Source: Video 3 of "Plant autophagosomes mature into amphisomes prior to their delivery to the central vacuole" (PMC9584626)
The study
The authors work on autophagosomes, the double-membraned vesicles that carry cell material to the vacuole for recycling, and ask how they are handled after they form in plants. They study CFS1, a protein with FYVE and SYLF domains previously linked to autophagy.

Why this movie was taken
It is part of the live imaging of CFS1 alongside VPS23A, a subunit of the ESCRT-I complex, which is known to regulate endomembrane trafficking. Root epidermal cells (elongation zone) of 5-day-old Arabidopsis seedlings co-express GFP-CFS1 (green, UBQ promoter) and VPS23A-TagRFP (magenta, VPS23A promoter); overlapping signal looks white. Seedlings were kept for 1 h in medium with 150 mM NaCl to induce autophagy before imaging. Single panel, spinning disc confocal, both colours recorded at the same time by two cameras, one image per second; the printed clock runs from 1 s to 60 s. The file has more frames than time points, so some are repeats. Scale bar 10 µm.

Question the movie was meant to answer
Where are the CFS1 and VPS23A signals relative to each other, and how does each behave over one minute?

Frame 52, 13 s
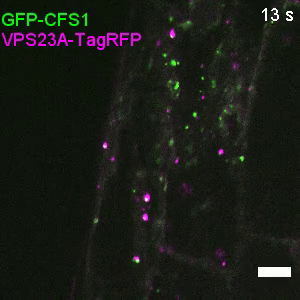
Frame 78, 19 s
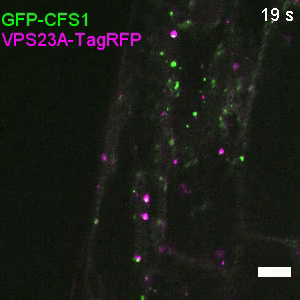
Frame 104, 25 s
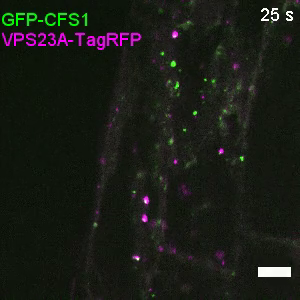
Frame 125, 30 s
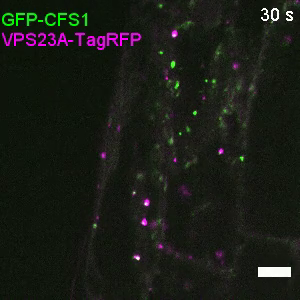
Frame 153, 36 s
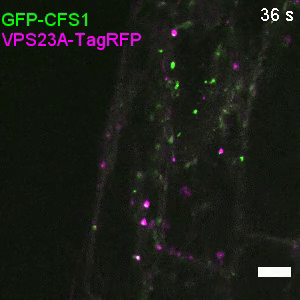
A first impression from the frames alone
An elongated, apparently branched CFS1 structure persists. Seen: a faint CFS1 patch becomes an irregular, seemingly branched line about 3-4 µm long, recognisable from about 13-19 s and clearer from about 30 s. It stays in place to 60 s with no clear VPS23A. The notes treat CFS1 almost entirely as puncta. Established: the SYLF domain can bind membranes and actin. Inference: this could be a tubular membrane, a phagophore-like sheet seen edge-on, CFS1 along actin, or a chain of small bodies. A thin cytoplasmic strand with diffuse GFP-CFS1, or overexpression, is a serious alternative.

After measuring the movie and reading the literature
Branched CFS1 line may be a cytoplasmic strand
In one salt-treated root cell, a faint, apparently forked line of the autophagy protein CFS1 is real and stays put for a minute, but it is probably a strand of ordinary cytoplasm beside the vacuole with a CFS1-rich blob in it, and the test that would prove this was not part of the movie.

What cannot be tested comes first: this movie has no free cytosolic marker, z-stack, ATG8 or actin label, and the paper has no free-GFP movie. The identity of the line is therefore inferred, from one structure in one cell.

Plant root cells are mostly vacuole, so cytoplasm is squeezed into a thin layer and into strands that cross or fold into the vacuole. A protein with a soluble pool draws these as lines and forks. The question is whether this line is more than that.

The line is real. It measures about 5 by 1.7 µm, is found in 6 of 6 ten-second averages, moves 0.3 pixel in a minute and stands 25-78 grey levels above a background spread of about 2. It does not form at 13-19 s: it is there, blurred, in the first five seconds. Its width then falls from 1.52 to 0.98 µm while its peak rises 2.5-fold. That looks like coming into focus. Against this, a second faint patch in the same cell hardly changes and local detail does not sharpen overall, so recruitment of CFS1 is not excluded.

In longer averages it sits on the border between hazy cytoplasm and dark vacuole. A thin line leaves its right lobe upward and a faint stub downward, which explains the apparent fork. Along its length there are two lobes with a dip, not an even tube.

Colour divides it. The right lobe has a magenta-to-green ratio of 0.67-0.82, just below neighbouring cytoplasm (0.81-1.25). The left lobe, about 0.6, and the dim stub, 0.16-0.43, are greener. Cytoplasm alone does not explain these; a CFS1-rich body or cluster in the strand would explain the left lobe. No VPS23A punctum lies on it, and compression leaks some green into magenta.

It is not exceptional: nine elongated objects persist in this movie, five greener than cytoplasm and four matching it. That split also weakens a purely cytoplasmic reading. Of three other movies, none has a lasting branched CFS1-only line. Movie 1 shows strands filled with both GFP-ATG8A and mCherry-CFS1; one CFS1 rod in movie 2 later separates into dots.

The paper does not discuss the line in the passages read, but Fig. 7A shows a three-armed node with a thread in both CFS1 and VPS23A. SYLF's actin and PI3P binding makes a CFS1-coated tubule or filament possible; nothing here resolves one. I put the strand with a CFS1-rich body at about 60%.

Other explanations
1. A row of unresolved CFS1 bodies. For: two lobes, cross-width 0.98 µm against a puncta median of 0.91 µm; a CFS1 rod in movie 2 separates into dots (1 example). Against: nothing separates here in 60 s. About 20% as the whole explanation.
2. CFS1-enriched tubule, sheet or phagophore. For: green excess, length, immobility, other green-rich elongated objects (4 besides A). Against: width unresolved, uneven brightness, right lobe near cytoplasm colour. About 10%.
3. CFS1 along actin. For: SYLF cosediments with actin in vitro. Against: no thinner than puncta, no transport along it (kymograph). About 5%; no actin marker.
4. Autofluorescence, bleed-through or another organelle. For: no untagged control. Against: shape does not follow the bright VPS23A spots. About 5%.
Noise, repeated frames or compression alone: rejected, since the shape recurs in 6 of 6 averages.

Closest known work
PMC9584626 (source, opened in passages and figures): nearest. Same protein and tissue; Fig. 7A has a branched node holding CFS1 and VPS23A. Left as new: only the greener left lobe, in 1 structure.
PMC5561093 (opened in passages): CFS1 and SYLF bind PI3P; SYLF binds actin in vitro; YFP-SYLF is punctate; no lines in those passages.
PMC6853982 (opened in passages): AtEH1/Pan1 puncta sit as beads on F-actin and at filament junctions; different protein, mobile puncta.
PMC4411111 (abstract only): transvacuolar strands and bulbs as normal vacuole structures; no CFS1.

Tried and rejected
Results against the refocusing reading: a second faint patch in the same cell (B) barely changes (green 6.6 to 8.3); fine detail in that part of the cell falls rather than rises (SD 6.31 to 5.39); step changes of A and a VPS23A disc about 9 µm away disagree (r -0.37, although the shared trend is 0.96). Drift is therefore local or tilted if present, and slow CFS1 recruitment is not excluded. The disc doubling (10.2 to 21.1) and fading on the left (strand 19.4 to 12.9; left cell 7.9 to 2.9) support it only as shared trends.
The first elongated-object detector missed the target and was discarded; the second finds it in 6 of 6 windows, but many of its hits in movies 1 and 2 are cortical edges or adjacent puncta, so counts are not rates. Skeleton branch count rejected (threshold-dependent). Per-pixel colour rejected because colour is stored coarsely; area averages used.

